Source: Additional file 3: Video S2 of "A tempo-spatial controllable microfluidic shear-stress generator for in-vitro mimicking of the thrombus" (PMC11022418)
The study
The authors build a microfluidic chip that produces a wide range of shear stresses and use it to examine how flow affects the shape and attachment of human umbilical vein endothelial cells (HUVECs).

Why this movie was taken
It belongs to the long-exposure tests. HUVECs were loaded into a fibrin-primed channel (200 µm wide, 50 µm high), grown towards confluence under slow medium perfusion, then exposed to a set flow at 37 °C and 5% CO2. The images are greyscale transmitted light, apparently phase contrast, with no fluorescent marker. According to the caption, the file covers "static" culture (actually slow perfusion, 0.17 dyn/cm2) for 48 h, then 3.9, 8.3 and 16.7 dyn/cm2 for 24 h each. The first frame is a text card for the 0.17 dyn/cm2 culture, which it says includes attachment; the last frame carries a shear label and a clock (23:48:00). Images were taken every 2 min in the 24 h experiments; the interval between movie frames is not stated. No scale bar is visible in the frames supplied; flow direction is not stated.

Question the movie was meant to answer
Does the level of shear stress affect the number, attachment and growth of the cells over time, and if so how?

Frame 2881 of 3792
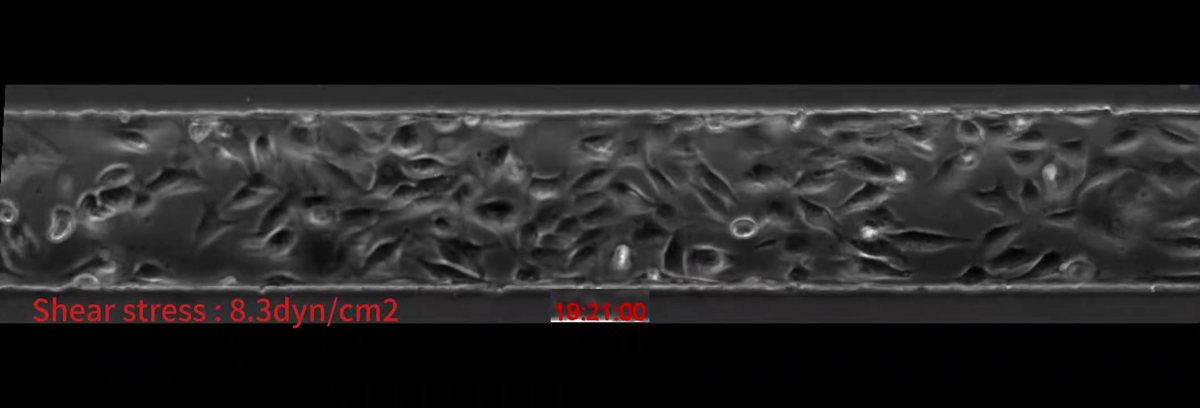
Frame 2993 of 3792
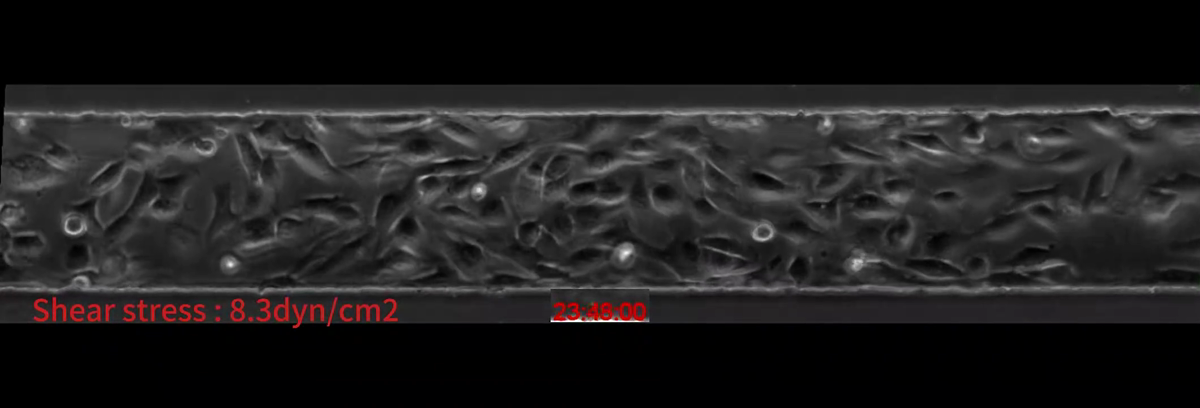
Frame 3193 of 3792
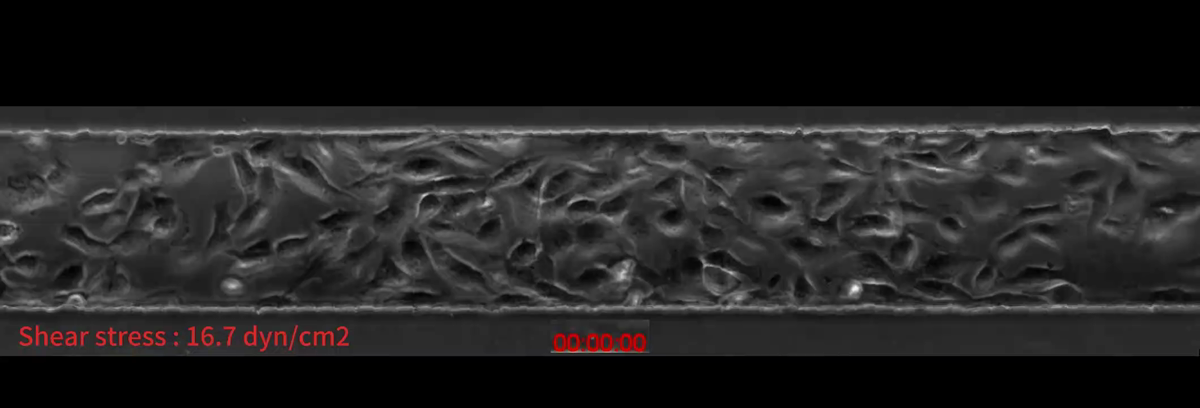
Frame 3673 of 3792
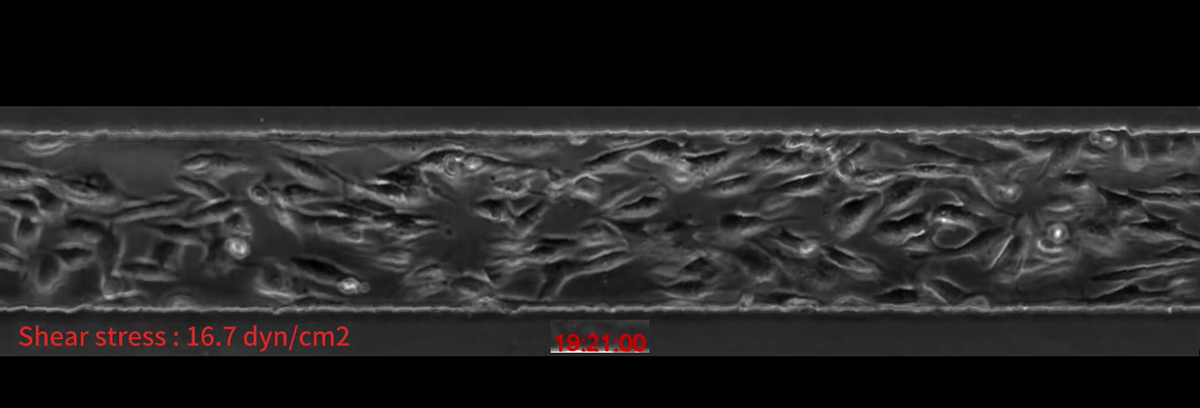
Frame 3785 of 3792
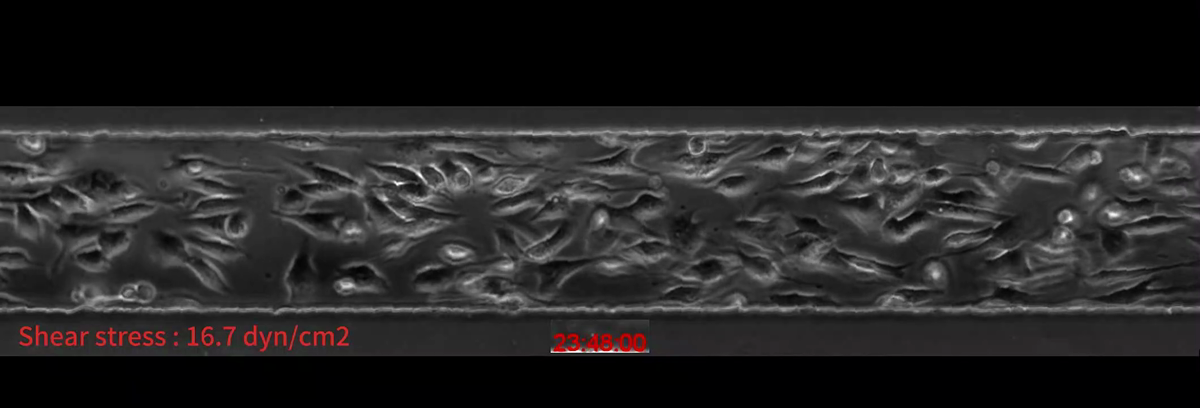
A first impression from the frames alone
Raised round cells gather beside a fan-like break in the aligned layer. Seen: most cells are parallel at 19 h, but near one end spindles point outward around a small region with a bright round cell beside it (frame 3673). By 23:48 several bright round cells cluster in about the same region (frame 3785). Known: in some epithelia, topological defects in cell orientation concentrate stress and promote extrusion or death. Inference: flow ordering may push disorder into a few defects where endothelial cells round up. One site cannot establish a link, and cells carried there by creep could also cluster.

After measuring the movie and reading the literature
Round cells beside a clear patch, cause unproven
Late in one channel under the strongest 24-hour flow, at least three neighbouring vessel-lining cells round up at the edge of a growing clear patch, but long-lasting round cells in that recording did not arise near breaks in cell alignment more often than chance (7 of 26, about 5 expected), so a causal link is not shown.

The tests needed to claim that alignment defects make endothelial cells round up are a positional test against shuffled controls, repeats in several channels and a death marker. The first could be run and did not support the claim for persistent round cells; the other two cannot be run on these files. The gathering itself is real, at one site.

Seen: at 19.4 h of 16.7 dyn/cm2, spindles near the right end converge on a small clear patch with one bright round cell beside it. From 20.5 to 21.7 h at least three neighbours on the right rim change from spread to round in view as the patch enlarges; low-texture area goes from at most 299 px to 481-1025 px and detected round cells from 1-3 to 3-6. These cells did not simply drift in. But the bright cell that marked the fan is older: round for about 11 h by tracking, probably about 16 h, and carried rightwards.

Tested across the stage: 7 of 26 persistent round cells were born near a defect, against 5.4 +/- 1.9 expected, and standing round cells are within 40 px of one 12.7% of the time against 11.3%. Against my reading, all detected births, most of them brief, show a small excess near defects in all three segments (p=0.003-0.03), perhaps because rounding cells are unmasked just before detection (inference). At 16.7 their surroundings are slightly less aligned (0.504 vs 0.523, p=0.0075), weakening to p=0.05-0.18 without this site and absent at 8.3. A second fan at x about 455 has 0-2 detected round cells near it, although by eye ring-shaped cells sit on its upper rim, so it is only a partial counterexample. Also against my own reading, clear surroundings do not predict births (p=0.29 and 0.61).

Untested: cause. The likeliest account (inference) is ordinary loss of spreading under shear at an opening patch, with spindles ending on the patch. Fate is unknown, and the patch might be a thin flat cell.

The source reports detachment at 16.7 dyn/cm2 and a 25.5% fall in number, unmapped. The nearest opened paper, PMC12518141, follows defects in flow-aligned aortic endothelium; extrusion or apoptosis at defects is described in simulations and glioma (PMC10112887; PMC12247727). What remains new is a single unreplicated episode, of low interest.

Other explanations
Alignment defect promotes rounding (about 15%). FOR: births of all detected round cells, including very short ones, exceed x-shifted controls near defects in all three segments: 3.9, 428 of 558 vs 405.5 (p=0.003); 8.3, 105 of 212 vs 90.5 (p=0.017); 16.7, 65 of 239 vs 53.9 (p=0.03). Surrounding alignment before births at 16.7 is slightly low: all 0.504 vs 0.523 (p=0.0075) and, earlier lag, 0.501 vs 0.518 (p=0.026); persistent p=0.13 and, earlier lag, p=0.045. AGAINST: persistent births near defects 53 of 71 vs 51.7 (3.9, p=0.39), 10 of 18 vs 7.3 (8.3, p=0.15), 7 of 26 vs 5.4 (16.7, p=0.26); standing round cells within 40 px 51.8/20.2/12.7% vs control 49.0/23.1/11.3%; without this site the 16.7 alignment effect is p=0.048 and 0.18 for all, 0.38 and 0.26 for persistent; at 8.3 it is absent (p 0.18-0.58). The all-births excess may be inflated because a cell that is about to round is not masked in the frames before birth (inference).
Drift of already round cells (about 10%): true of the oldest cell, not of the at least 3 rim cells.
Mitotic rounding (about 12%): cells stay bright about 2-3 h with no clear daughters by eye, longer than usual mitosis (established knowledge); not excluded for each cell.
Chance grouping or imaging (about 8%): p=0.014 at one chosen frame.

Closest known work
Nearest: PMC12518141 (opened by passages): about 20 dyn/cm2 on human aortic endothelial cells, defect numbers and strings during alignment. Same: flow-ordered endothelium with falling defect number. Differs: passages read cite defect-linked apoptosis but do not test rounding at defects. Left as new: one episode of rim-cell rounding at a patch in HUVECs, without a proven link.
PMC10112887 (opened by passages): simulated extrusion correlated with +/-1/2 defects; describes Saw et al. 2017 in epithelia. No flow.
PMC5439518 (Saw et al. 2017): not available.
PMC12247727 (opened by passages): glioma caspase signal about 30% higher at -1/2 and about 33% lower at +1/2 heads. Tumour cells, no flow.
PMC13469578 (opened by passages): simulated hole formation at defects, none at high friction.
PMC11022418, the source (opened): detachment at 16.7, position not mapped.

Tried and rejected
First alignment test at 16.7 (p=0.000 for lower alignment before births; also p=0.000 for all births at 3.9 and 0.007 at 8.3) sampled the cell's own non-elongated texture; replaced by an annulus that excludes the cell, leaving a difference of about 0.02 at 16.7 and none at 8.3 (3.9 not rerun). Texture rank of standing round cells: 0.48 vs 0.50 at 16.7, 0.53 vs 0.50 at 8.3, 0.58 vs 0.51 at 3.9. Unmasked defect map dropped because round cells create defects. First annulus run printed nothing. Limits: the detector misses ring-shaped and some rim cells; 14 px smoothing misses fan A, so a radial score was used, and fan A is not radial at 3571 (0.01, rank 0.33). Not run: several channels, death marker, cell segmentation, hand-scored ring cells.

